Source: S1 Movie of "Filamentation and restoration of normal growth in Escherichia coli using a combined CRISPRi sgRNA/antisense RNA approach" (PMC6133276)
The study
The authors use plasmid-encoded dCas9 and guide RNAs (sgRNAs) to repress ftsZ, a gene needed for cell division, and antisense RNAs to counteract the sgRNAs. aTc induces dCas9, IPTG the sgRNAs and AHL the antisense RNAs. Extra "sponge" (decoy) binding sites for dCas9-sgRNA are meant to set a threshold against leaky expression.

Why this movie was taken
It is the control without CRISPRi inducers. E. coli BL21(DE3) pLysS carrying the CRISPRi and anti-sgRNA plasmids are in a microfluidic chamber fed with fresh medium at 37°C. Single panel, overlay of bright field/phase contrast (grey), mRFP (red; constitutive, on the anti-sgRNA plasmid) and mVenus (on the CRISPRi plasmid, aTc-inducible like dCas9; display colour not stated). Exposure times were set automatically, so brightness may not be comparable between frames. Traps are about 1 µm high. The clock is in h:min, 00:00 to 03:30, 22 frames, about 10 min apart. Scale bar 5 µm.

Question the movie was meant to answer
Without inducers, what are the shape, length, growth and division of cells carrying both plasmids?

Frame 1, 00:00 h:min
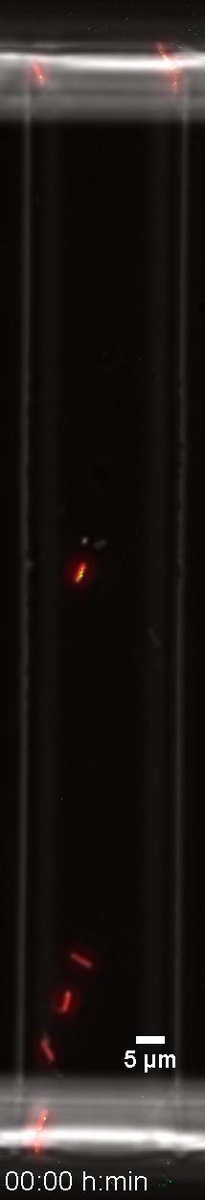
These E. coli carry a repression circuit aimed at their own division machinery. Normally FtsZ polymerises into a ring at mid-cell, recruits the wall-building division proteins and lets each rod split after roughly doubling its length. When dCas9 and an sgRNA occupy ftsZ, transcription is blocked and existing FtsZ is diluted by growth. In other work, FtsZ-deprived cells keep growing for several mass doublings but cannot septate, so they become filaments (PMC5061873). Here neither aTc nor IPTG is supplied, so the run tests whether leaky dCas9 and sgRNA are scarce enough for division to proceed.

The founders are few: one cell mid-trap, a small group toward one end (the far end), and others at both openings, including a pair at the opposite end (the entrance). Medium can probably enter at both. Most are single short rods about 3–5 µm long, so they begin without obvious filamentation. Their mRFP shows that they hold and express the anti-sgRNA plasmid. The mid-trap cell also gives a strong grainy second signal, probably mVenus; that could reflect leak from the aTc-inducible promoter, but a few similar specks lie over the entrance cells and in cell-free medium, so noise under automatic exposure could also explain it. The small bodies beside it lack visible mRFP and may be debris or non-expressing cells. One frame cannot show which founders are growing.

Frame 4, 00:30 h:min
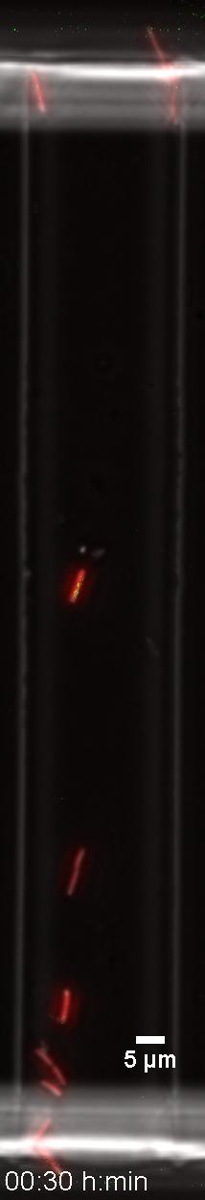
The founders are growing quickly at constant width, inserting new wall along their flanks as their mass increases. Two far-end founders, the rod nearest the opening and the one that has drifted farther into the trap, probably the same founder as before, stretch from about 4 µm to 7.5–8 µm in 30 minutes, a near-doubling. The curved rod between them and the mid-trap cell gain only about half to two-thirds, so growth rates or cell-cycle stages differ. At the entrance the rods at the opening lengthen too, one reaching out into the medium.

Completed division is not yet clear. The rod near the far opening has a slight bend and a fainter gap near mid-length, probably a septum forming where FtsZ has assembled. The short cell beside it appears only at 00:30, while that rod is still full length, so it probably moved in from the far opening. Doubled length therefore does not yet mean filamentation; the next interval should distinguish them.

Because the mid-trap cell elongates, its grainy signal is unlikely to mark a dying cell; mVenus leak or exposure noise remains possible. The grey bodies beside it do not grow.

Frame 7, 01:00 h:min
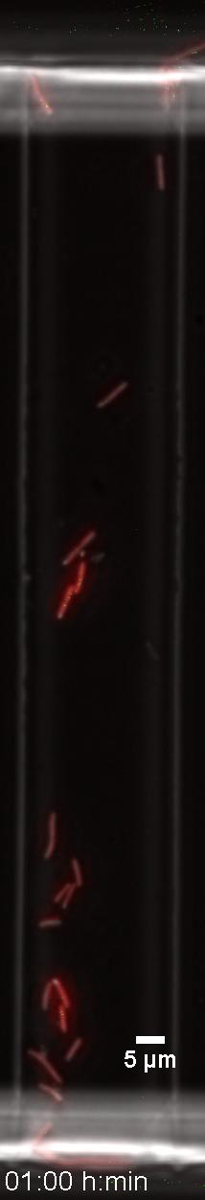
The cells are now completing division, so enough FtsZ is available to build working septa. The 8 µm rod near the far opening is about half that length ten minutes later; a short cell that then appears deeper in the trap may be its drifting sister. This supports the earlier septum reading. The remaining half regrows to about 7 µm by 01:00, consistent with a doubling time near half an hour. The rod farther in splits by 00:40 into two rods of about 4–5 µm.

The curved and mid-trap founders reach 8–9 µm, kink at mid-length, then separate into daughters of roughly 4–6 µm whose poles slip past each other. They divided later, but division was not blocked. Below the entrance, a kinked rod of about 9 µm at 00:50 is replaced by one of about 6 µm, probably one of its halves. Loose cells also drift through, so rising numbers are not all births.

Both founders' daughters keep their bright mRFP, probably inherited protein and plasmid load. Similar grainy specks occur in cell-free medium, which weakens the case for mVenus leak; noise or mRFP bleed-through is likelier.

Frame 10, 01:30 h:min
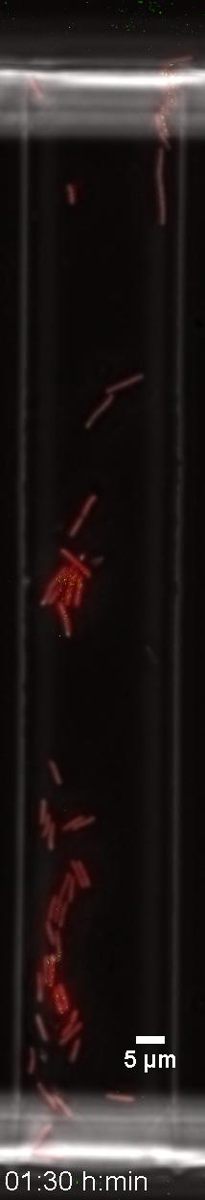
Growth and division are now cycling together, and the short-rod population is maintained as it expands. The 6.7 µm rod in the entrance half lengthens to about 11 µm, then probably splits by 01:30 into two rods of roughly 7 µm meeting at a kink. That total implies a doubling time near 28 minutes. The rod beneath the entrance reaches 13 µm with a bend; delayed septation or two sisters still end to end both fit, and one long cell does not show FtsZ repression.

The mid-trap and curved founders' descendants divide again. Their daughters slide alongside each other into compact bundles, probably because growing sisters push past one another once separated. Some gains elsewhere may be arrivals.

These lineages stay brighter in mRFP than neighbours in the same frame, despite dilution by growth. Continued higher expression, perhaps from more plasmid copies, now seems likelier than inherited protein alone. Their grainy second signal flickers rather than rising steadily, so sustained mVenus induction is unsupported, though leak remains possible.

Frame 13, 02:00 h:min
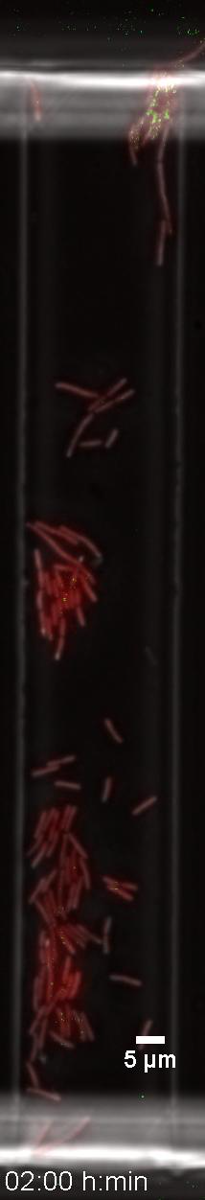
Growth is still balanced by septation, so cell number rises while cell length stays bounded. The mid-trap bundle roughly doubles in 30 minutes, from about 10 rods to about 20, with most still around 4–7 µm. This fits the earlier doubling time and shows that the crowded cells are probably still well fed.

The rod beneath the entrance reaches about 16 µm, then a short rod of about 5 µm hinges away from its inner end and slips alongside. That favours sisters or nearly finished septa joined end to end over a division block. Near the far end, small groups expand into a nearly continuous colony, as growing rods push one another into fanned, aligned packs. Loose rods appear in open space too, so arrivals or shed cells also change the count.

The grainy second signal strengthens among cells crowded at the entrance but weakens in the mid-trap bundle. Local mVenus leak is possible, but similar specks in the adjoining medium prevent a firm assignment. Even if leak occurs, division continues.

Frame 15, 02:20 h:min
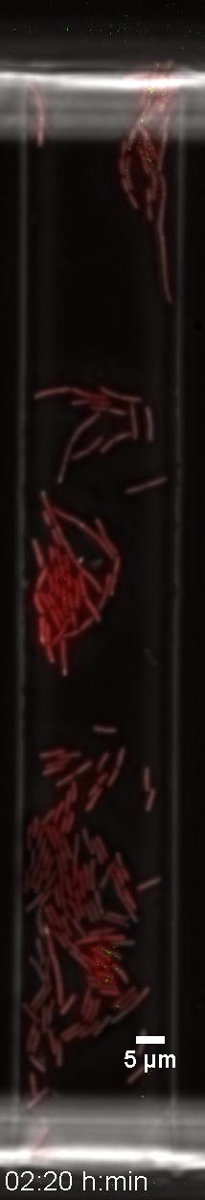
The colony is still in steady growth and division. The far-end pack fills out with many more rods, mostly about 3–6 µm, and spreads sideways and toward mid-trap, as expected if each rod keeps making enough FtsZ to septate. Small packs of parallel rods suggest sisters sliding past each other, though arrivals may add to the gain.

Around the mid-trap bundle, outer cells join end to end into an outward-bowed arc with visible kinks, probably daughters whose growth buckles the line. Longer forms persist: a curved rod of roughly 13 µm in the far colony, and the string below the entrance, now over 20 µm. The string's joints are poorly resolved, so delayed septation in a few cells remains possible.

The grainy signal fades at the entrance and appears in a far-end cluster. Division would dilute mVenus more slowly, so the fading is probably not protein loss. Equally mRFP-bright mid-trap cells lack clear specks, which weakens my earlier bleed-through explanation.

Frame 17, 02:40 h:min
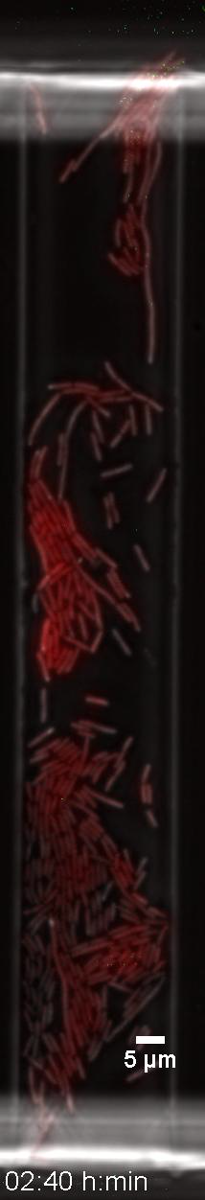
Growth and septation are still coupled, and the expanding colony is now filling the trap. At the far end, most rods are about 3–5 µm while their packs close the gaps and spread nearly wall to wall. The mid-trap bundle, with rods of about 4–6 µm, lengthens along one wall until it almost meets the group nearer the entrance, probably because crowded growth pushes cells toward free space. Its outer arc breaks by 02:30 into short rods, some lying side by side, which supports a chain of separated daughters rather than a filament.

The string below the entrance still advances, its tip moving about 10 µm in 20 minutes. Pushing from behind, growth and delayed septation could each contribute.

Neighbouring far-end patches differ in mRFP, and a few rods look nearly grey, probably from differing plasmid copy number or plasmid loss. The far-end cluster's grainy signal largely fades while its rods stay mRFP-bright, so sustained mVenus accumulation remains unsupported.

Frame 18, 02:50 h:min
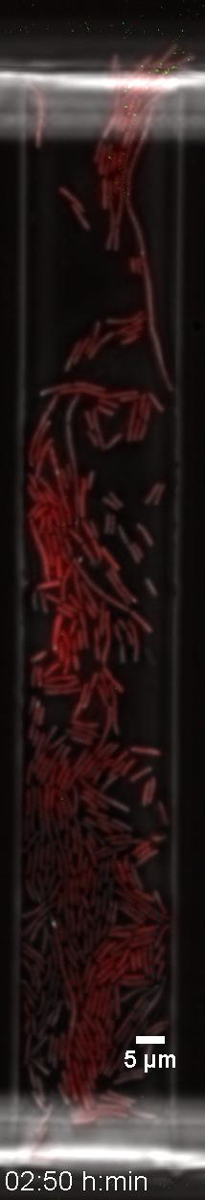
The expanding packs are now merging into one nearly continuous colony. The mid-trap bundle loosens and its rods fan out toward the far-end group, closing a gap that was almost empty ten minutes earlier. The area covered by cells rises by only about a fifth in this time, within the quarter expected from division near every half hour, so growth can supply the mass while pushing and drift bring it into the gap; a large influx is not needed. Most rods are about 3–5 µm, slightly longer around mid-trap, so septation continues to keep pace with elongation.

The string below the entrance advances another 5 µm and now runs smoothly for about 30 µm with few visible joints. This weakens my earlier preference for separated sisters: one or more filaments with delayed septation are equally plausible, though rare here.

Dim-mRFP cells form a dense far-end patch, so low reporter expression does not visibly prevent growth. The bundle's mRFP looks weaker, probably because cells overlap less or exposure changed, as dilution alone is slower. The grainy specks still flicker.

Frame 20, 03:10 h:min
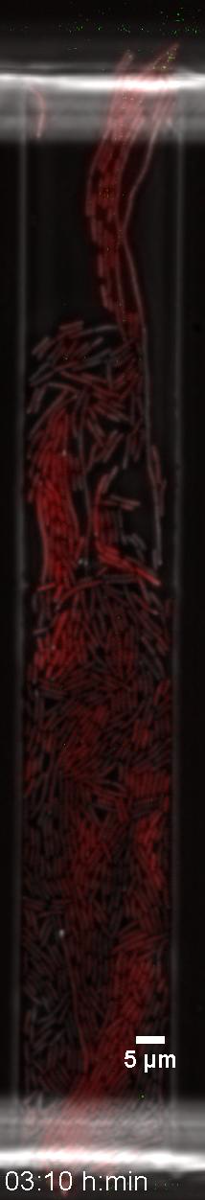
The population has grown from merging packs into an almost confluent sheet, because cells keep elongating and septating while the walls leave little room. By 03:10 the far half is packed wall to wall and joined to the mid-trap group. Resolvable far-end rods are now mostly about 3–4 µm, shorter than the 4–5 µm common there at 02:00, so septation is not merely continuing but running slightly ahead of elongation. Slower growth as crowded cells share medium is a likely cause, since E. coli is smaller when it grows more slowly (PMC3723540); ftsZ repression would do the opposite. Cells also crowd the far opening, where continued growth probably pushes them out.

The entrance pack moves little at first, then advances roughly 10–14 µm in ten minutes. The string beside it advances about 10 µm, then about 20 µm. Short rods lying against it shift about 9 µm inward in the second step, so bodily pushing or drift explains part of the jump and elongation or sliding the rest. It still shows few joints, and a thin strand of about 20 µm persists among short far-end rods, so rare delayed septation remains possible.

Bright- and dim-mRFP cells stay in coherent patches, probably related cells kept together by packing. Entrance specks brighten at 03:00 and then mostly disappear, so mVenus induction remains unsupported.

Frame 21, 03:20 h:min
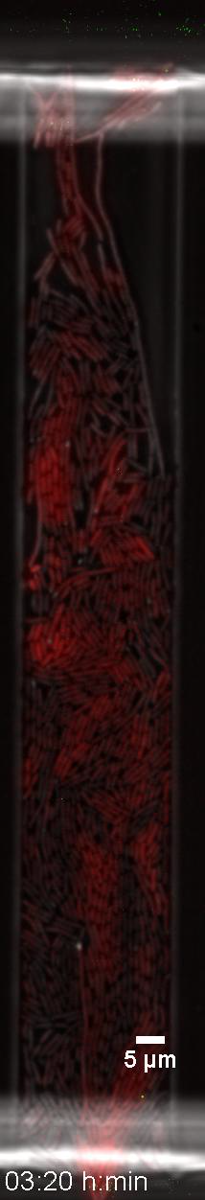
Growth is now pushing the colony toward both openings. The entrance-facing front advances about 10 µm in ten minutes, and packed short rods fill most of the gap that remained along one wall. Growth throughout a nearly full trap can drive this, because each cell's added volume is passed on as displacement. The rods themselves are shrinking: most that can be resolved are about 2.5–4 µm. Division is therefore still outpacing elongation, as expected if crowding limits nutrients, though some tilting of cells in the packed layer could exaggerate it.

The entrance stream swings toward the opposite wall and splits at the opening. The string reverses: the short rods lying against it, carried inward before, now move about 7–8 µm back toward the entrance, and its visible inner end lies about 17 µm closer to the entrance or is partly buried in the pack. It also bends sharply at the opening. That fits outflow driven by the colony, perhaps with drag from medium outside, and shows that tip movement is a poor measure of elongation. The string runs for roughly 60 µm with few joints, and a thin far-end strand now reaches nearly 30 µm. Delayed septation in a small minority therefore looks more likely, though unresolved chains remain possible. Its cause, including leaky ftsZ repression, cannot be assigned.

Bundle specks at the entrance mostly vanish, again giving no support for mVenus induction.

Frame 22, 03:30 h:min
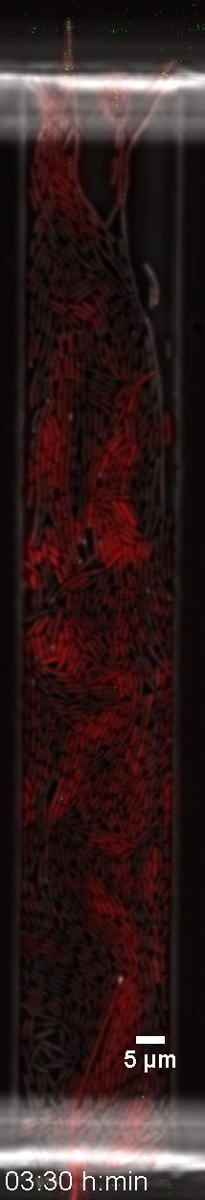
The colony has nearly filled its trap and now sheds cells at both ends, so growth continues as outflow instead of filling space. Packed cells now reach the entrance along one wall, leaving only a pocket by the other, and strands project past the opening. The rods have become distinctly short: most that can be resolved are about 2–3.5 µm, against 4–5 µm at 02:00. Septation therefore goes on while each cell elongates less before dividing. In other work E. coli cells shrink in this way as nutrients run down toward stationary phase (PMC13018629), so poor supply inside the packed trap is the likely cause; tilted or overlapping cells could contribute. It is the reverse of what ftsZ repression would produce.

The expanding pack presses the string toward the opposite wall, where it forks near the opening. That suggests at least two strands, so my 60 µm estimate is probably too long for one cell. The far-end strand tilts and shifts sideways as mRFP-bright neighbours stream out, probably pushed by the packed colony. A curved body in the pocket lacks visible mRFP; it may be a plasmid-free cell or debris.

Across the movie, any leaky repression was too weak to stop most cells dividing. Rare delayed septation remains possible, and the flickering specks neither demonstrate nor exclude dCas9 leak.

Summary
In these cells FtsZ rings build septa, while an uninduced dCas9/sgRNA circuit stands ready to repress ftsZ. At 00:00 a few mRFP-expressing rods, mostly 3–5 µm long, sit mid-trap and at both ends. By 00:30 the fastest have nearly doubled in length. The first divisions are visible at 00:40, and by 01:00 founders of 8–9 µm have split into daughters of roughly half that length, so functional FtsZ is available. Repeated elongation and septation, with a doubling time near 28–30 minutes in tracked cells and in colony area, builds aligned packs by 01:30–02:20 as sisters slide past each other. From 02:40 the packs merge, helped by growth-driven pushing and drift. The far half is confluent by 03:10. By 03:30 the colony nearly fills the trap and pushes cells out of both ends. Meanwhile the rods shorten, from mostly about 4–5 µm at 02:00 to about 3–4 µm at 03:10 and 2–3.5 µm at 03:30, so division keeps up with, and late on outpaces, elongation. A few long strands persist, and mRFP settles into bright and dim patches.

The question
Without inducers, cells are mostly straight rods, about 3–6 µm long while space is free and 2–3.5 µm in the packed trap. Early on they grow rapidly and divide near mid-length after reaching roughly 7–9 µm, without general filamentation. The movie answers this clearly for the population: 00:30–01:00 shows elongation and first divisions, 01:30–02:20 repeated cycles, and 03:10–03:30 short rods in a packed colony. The induced movie of the same study gives the contrast: there cells elongate into filaments tens of micrometres long, with mVenus filling them evenly. The answer is only partial for rare long cells, because septa inside the strands are unresolved. It cannot measure circuit leak: the specks are grainy, flicker and also occur in medium, exposure varies, and mRFP reports only the anti-sgRNA plasmid.

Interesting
1. Rods shorten steadily as the trap fills. The shortening is clear, its cause a guess: nutrient limitation and slower growth are likely, as E. coli is smaller when it grows slowly (PMC3723540), while tilted or overlapping cells could exaggerate it. Faster feeding, shallower colonies and tracking single-cell growth rate against birth length would test it.

2. Rods differ in mRFP within single frames, and bright and dim cells form coherent patches by 03:10–03:30. This could reflect inherited plasmid copy number or plasmid loss. The difference is clear and its cause is a guess. Lineage tracking, plating with and without antibiotic, and plasmid-specific FISH or qPCR on sorted cells would test it.

3. A few long strands persist among short rods, at the entrance and in the far half (02:20–03:30). They could be filaments from leaky ftsZ repression, SOS-blocked division, or unseparated chains; the entrance string did show a clear joint and shed a short rod at 01:50–02:00. Their presence is fairly certain, their nature not. Membrane dye, FtsZ and SOS reporters, and a strain without dCas9 would separate these.

4. Late in the movie cells move roughly 10 µm per ten minutes, and the entrance string, carried inward until 03:10, is carried back toward the entrance by 03:20. Growth pressure probably drives this, with drag from the medium contributing; I am moderately sure. Varying flow, or halting growth while flow continues, would test it, with velocity mapping to compare displacement with local growth.

